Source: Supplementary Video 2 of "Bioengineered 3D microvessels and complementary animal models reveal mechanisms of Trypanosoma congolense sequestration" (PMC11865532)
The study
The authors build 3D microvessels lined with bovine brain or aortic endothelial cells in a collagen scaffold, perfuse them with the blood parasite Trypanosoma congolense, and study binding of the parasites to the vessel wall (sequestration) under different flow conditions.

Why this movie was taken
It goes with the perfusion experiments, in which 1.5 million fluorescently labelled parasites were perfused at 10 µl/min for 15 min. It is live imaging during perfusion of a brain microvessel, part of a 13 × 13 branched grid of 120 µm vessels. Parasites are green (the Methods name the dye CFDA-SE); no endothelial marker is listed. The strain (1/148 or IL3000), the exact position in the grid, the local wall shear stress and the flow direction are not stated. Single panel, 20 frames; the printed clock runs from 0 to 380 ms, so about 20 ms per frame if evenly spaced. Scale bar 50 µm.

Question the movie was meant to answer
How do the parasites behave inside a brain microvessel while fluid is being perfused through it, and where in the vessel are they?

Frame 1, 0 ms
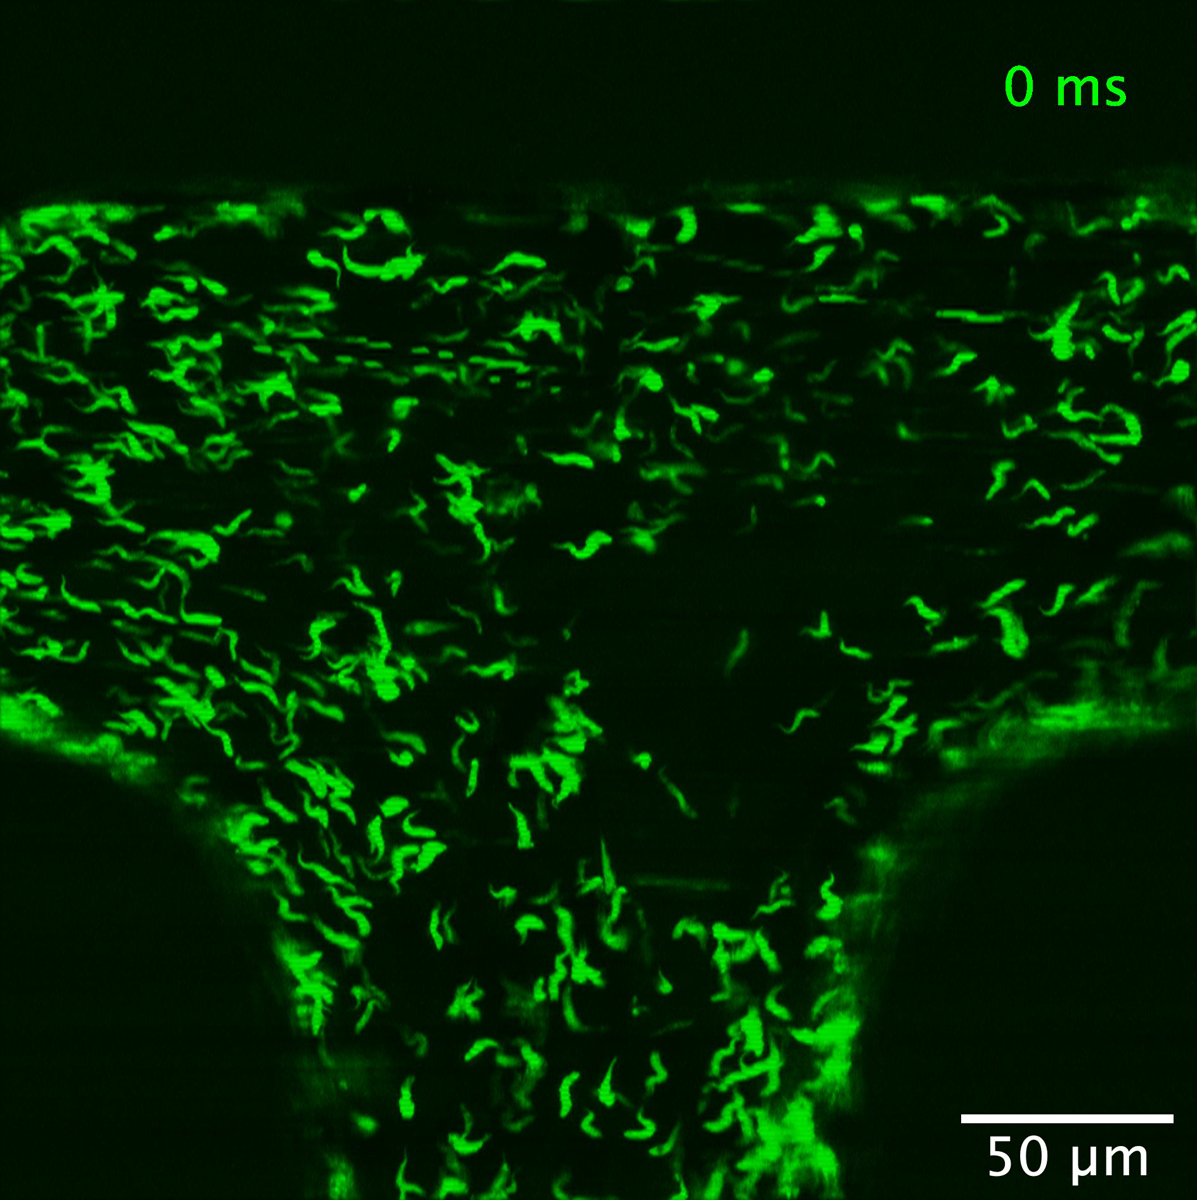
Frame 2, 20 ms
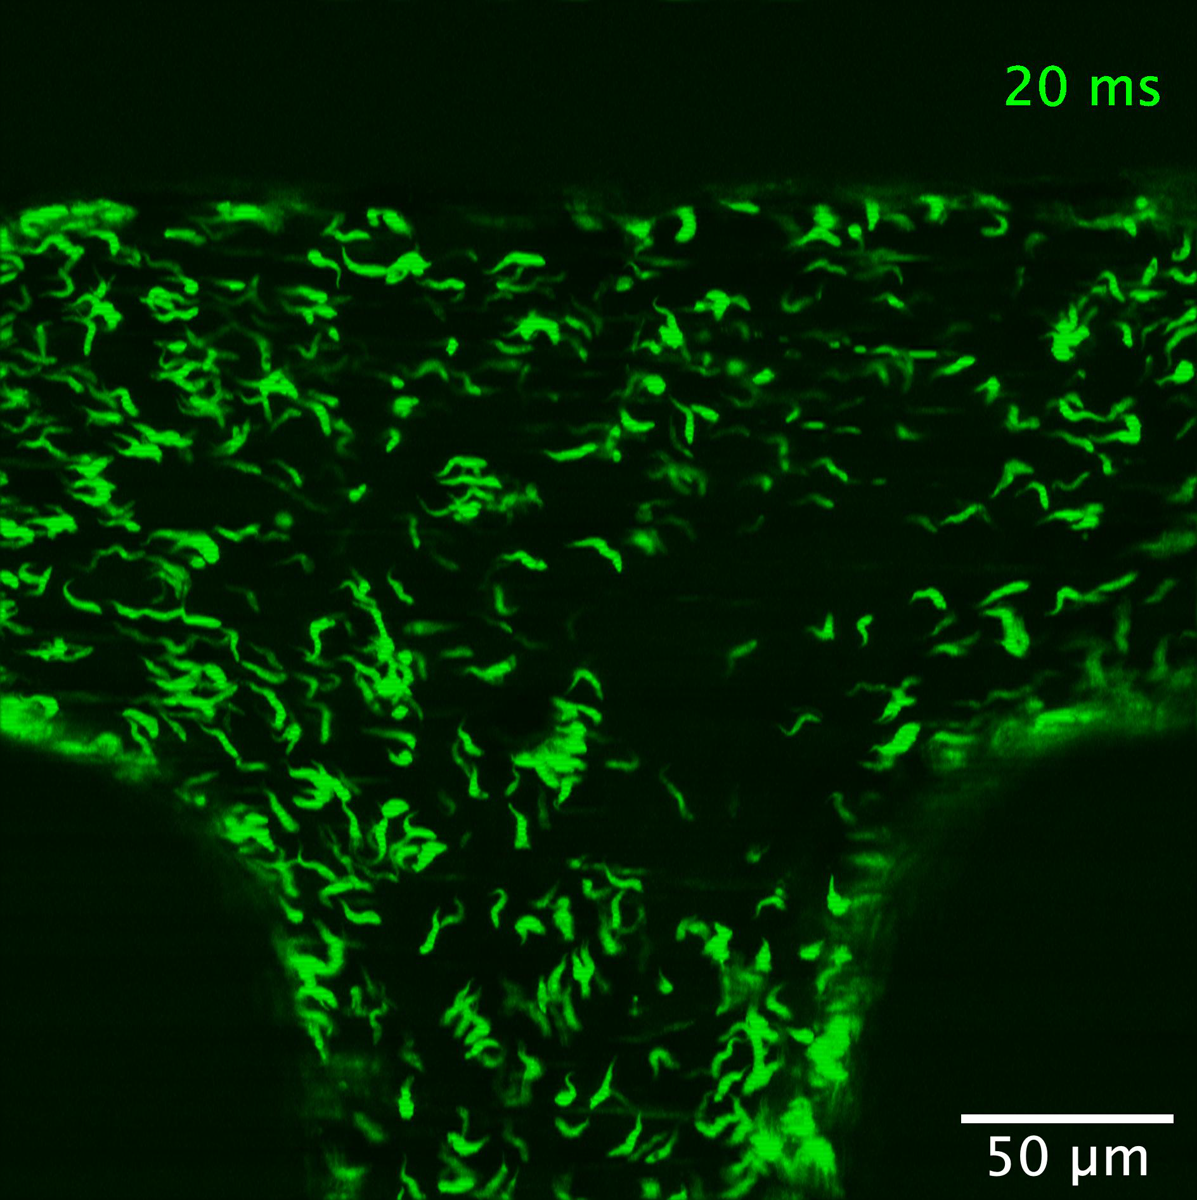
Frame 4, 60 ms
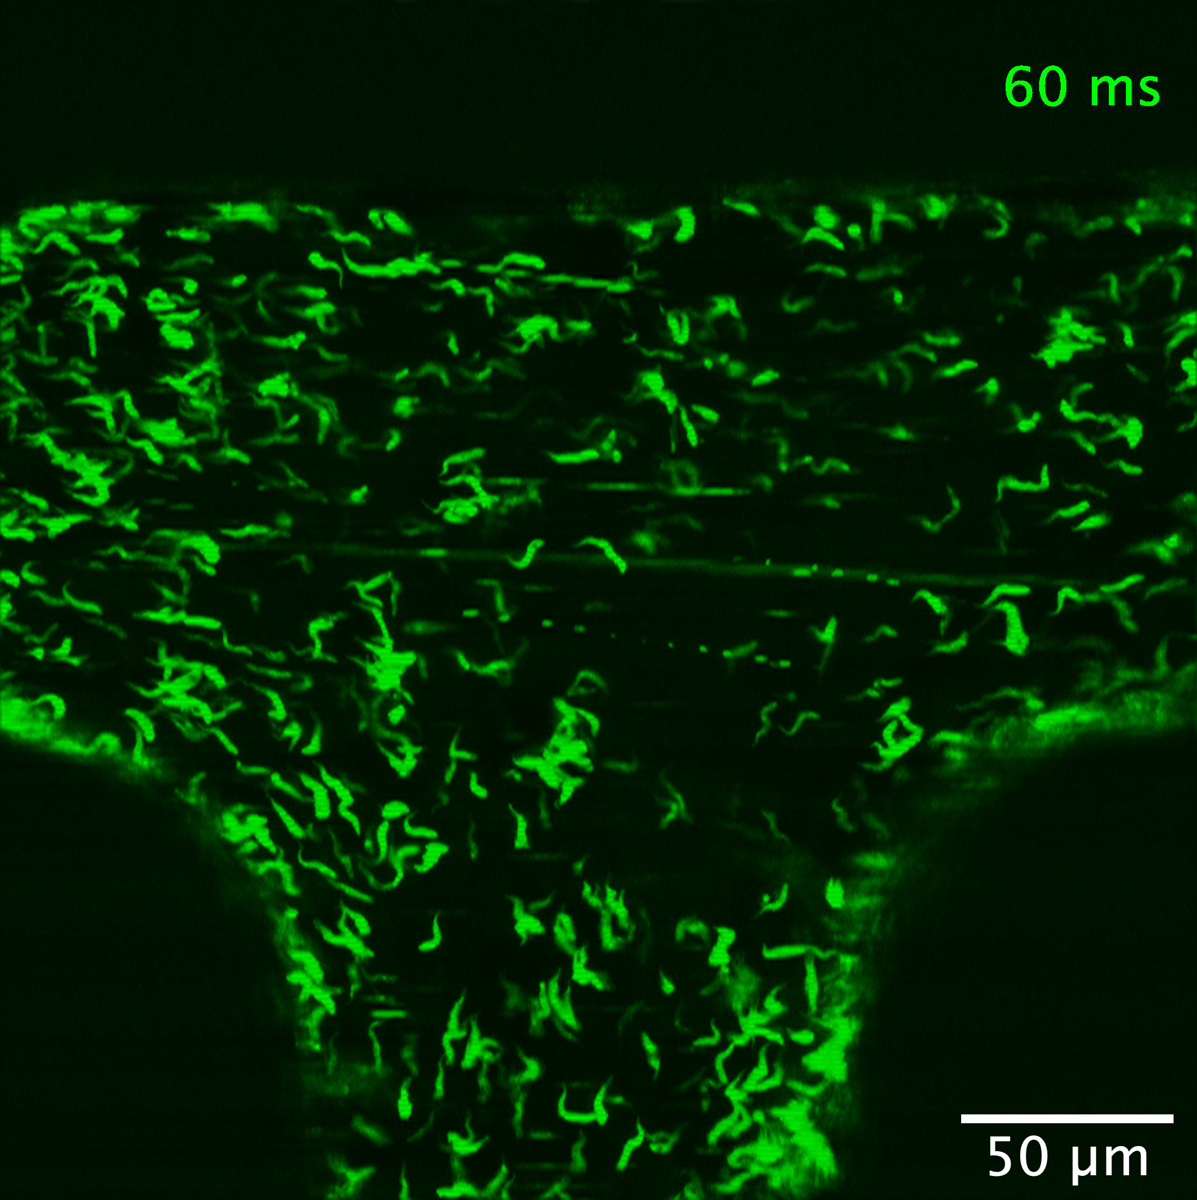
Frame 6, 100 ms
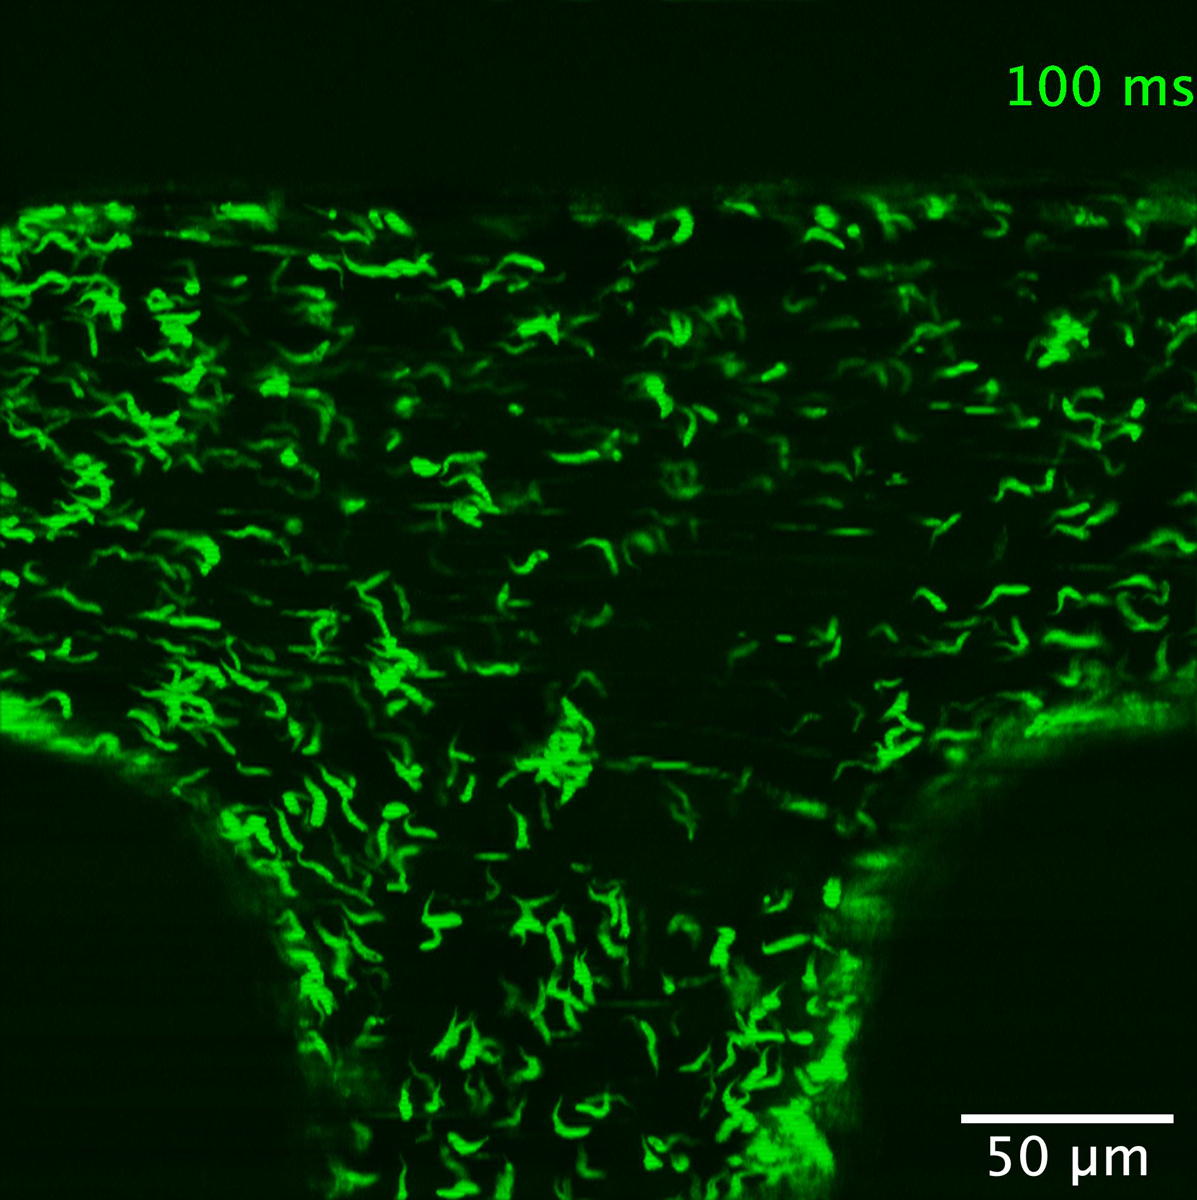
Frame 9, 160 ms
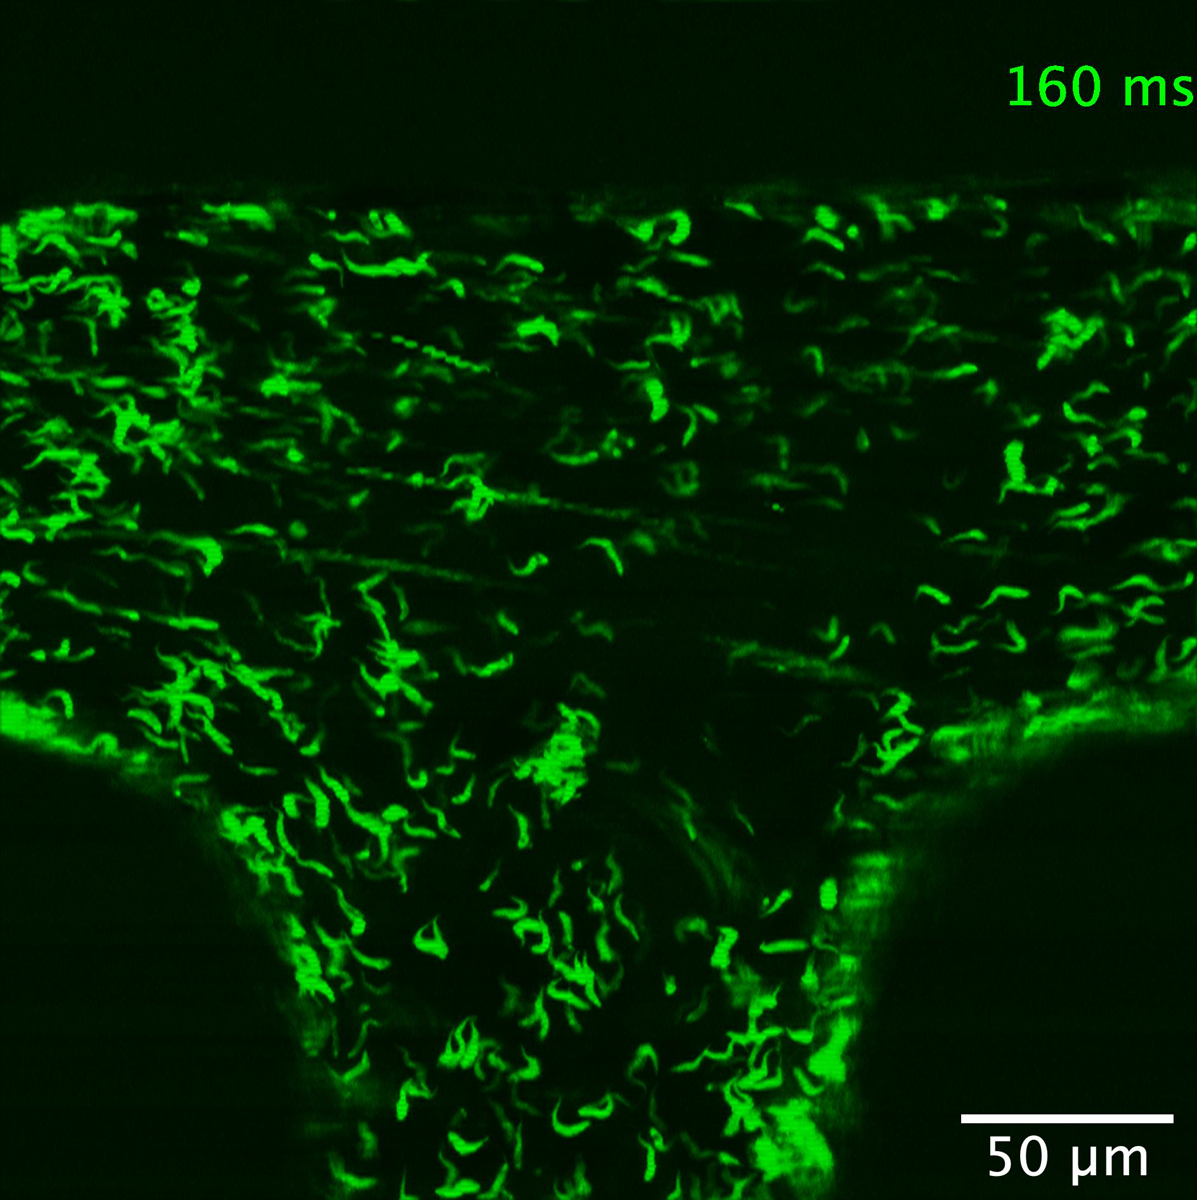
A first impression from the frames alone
Carried parasites act as an internal clock and suggest the printed 20 ms interval may be too short. Seen: fast parasites leave rows of dashes, one scan line each, advancing up to about 10 µm per line (Note 7). Calculation: if the lines divide 20 ms evenly, this means more than 100 mm/s, whereas all 10 µl/min through one 120 µm vessel gives a mean of only about 15 mm/s, and a branch of a grid should usually carry less. A line time near 1 ms would bring the speed to about 10 mm/s, so a whole frame would last hundreds of milliseconds. Inference: if the clock is compressed, the body that moved 16 µm into the branch travelled at tens of µm/s rather than 400 µm/s, close to the reported swimming speed. Passive drift could then no longer be assumed, and the observed holding time would be seconds rather than 0.38 s. This changes nearly every rate in the movie. A locally higher flow or a line misassignment is the alternative.

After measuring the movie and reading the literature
Movie clock conflicts with the stated flow speed
Parasites carried past the camera jump so far between neighbouring scan lines that either the movie lasted longer than the printed 0.38 seconds, or this vessel was perfused much faster than the paper says.

The test that would settle this, the raw line time or a measured local flow, cannot be run. What can be tested is whether the dashes record fast parasites line by line, and what speed that implies.

Trypanosoma congolense cells carried through the vessel leave dotted rows. The picture contains about 236 native scan lines, and each dash lies one line below the last. An automatic search found four rows of at least five dashes against none in 20 shuffles; all eight rows of at least four dashes run rightwards. In frame 18 the steps alternate long and short away from the image centre, as expected for a beam sweeping both ways. That model fits better than even spacing (5.3 against 8.9 px, permutation p 0.0006). A single scan parity is preferred in seven of seven rows, but strongly only in frames 18 and 20; frame 16 prefers even spacing and frame 4 is unreadable for this purpose. Two rows therefore carry the sharp proof.

If 236 lines took 20 ms, the seven rows moved at 45 to 188 mm/s. The paper models 0.4 to 15.2 mm/s at its stated pumping rate, fastest near the grid corners, and the parent human model has nearly the same range. All seven rows break that ceiling. Meeting it needs frames of at least 60 ms for the slowest row, 168 ms for frame 18 and 247 ms for frame 20.

One finding weakened my first estimate. The simulation precedes remodelling by the cells, and the paper's stained cardiac vessel is only about 45 µm high. If the entire pump output ran through one such flat vessel, my estimate of the peak is about 79 mm/s. Frames 18 and 20 would still exceed it, but by only 1.6 to 2.4 times. The conflict is firm against the paper's model; the size of the clock error is not.

I put a mis-set clock at about 80% and unreported faster flow at about 18%. High shear on the many attached cells argues against the latter. A beat-based timer gave no usable answer. Active swimming by slow cells, near the published 20 µm/s, and attachment lasting seconds are untested inferences.

Figures 1-3, the supplementary figure text and the first reporting-summary pages give no timing for the movie. Reading speed from scan lines is established (PMC6610068). The result is a caution about one movie's time stamp, not new parasite biology.

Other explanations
1. The clock is right and flow was several times faster than stated (flush, pressure transient, pump setting), possibly helped by a flat lumen. Fits all dashes. Against: exceeds the full pump output even in a flat lumen for 2 rows (frames 18, 20), and implies high shear on cells that remain attached. About 18%.
2. Chance alignment, several cells or compression. Against: 4 real rows against 0 in 20 shuffles, one-line pitch, scan-direction alternation. About 1%.
3. Wrong scale bar. Against: vessel width about right. Below 1%.
4. Several lines recorded per sweep: each dash is one native line thick, not a block. Below 1%.
5. Skipped frames: cannot reduce the line-to-line speed under the printed clock; it worsens the conflict. Rejected.

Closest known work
PMC6610068 (passages opened), the nearest: red-cell displacement between successive laser scan lines gives speed, and scan direction biases it. Same physics, reversed here: a stated flow bounds the line time. Left as new: only the conflict in this particular movie.
PMC6538777 (passages opened): parent human brain grid, 0.3-16 mm/s at 10 µl/min, live video at 36 frames/s; same flow range, different parasite and movie.
PMC4752354 (passages opened): T. congolense swims near 20 µm/s; one cell 17 µm/s at 6 Hz. Makes the swimming idea possible only.
PMC9307270 (passages opened): same parasite in mice at 20 frames/s, no perfused device.
PMC9022085 (listing only): line-scan blood velocity methods.

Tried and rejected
Flagellar beat as a timer: 0 of 212 tiles recovered above their lag-1 correlation by the set margin, and 14 of 212 showed a small rebound that was not inspected. A synthetic isolated cell beating at 6 or 12 Hz and sampled every 20 ms does rebound strongly, so regular isolated beating is not evident; but real tiles hold several irregular or stuck cells, so this is weak evidence at best and not used.
Frame 4 row: duplicate or misread dash, no useful fit (10.5-12.4 px). Frame 16: uniform spacing fits better, and one dash position was below background (-9), so that row is partly hidden.
Zigzag bodies as within-scan beating: look like overlapping or bent cells.
Remembered scan-rate limits of the LSM 980: not verified and the live microscope is not named; not used.
My earlier claim of at least six-fold compression as a hard bound: withdrawn after seeing the flat lumen in Fig. 1B.

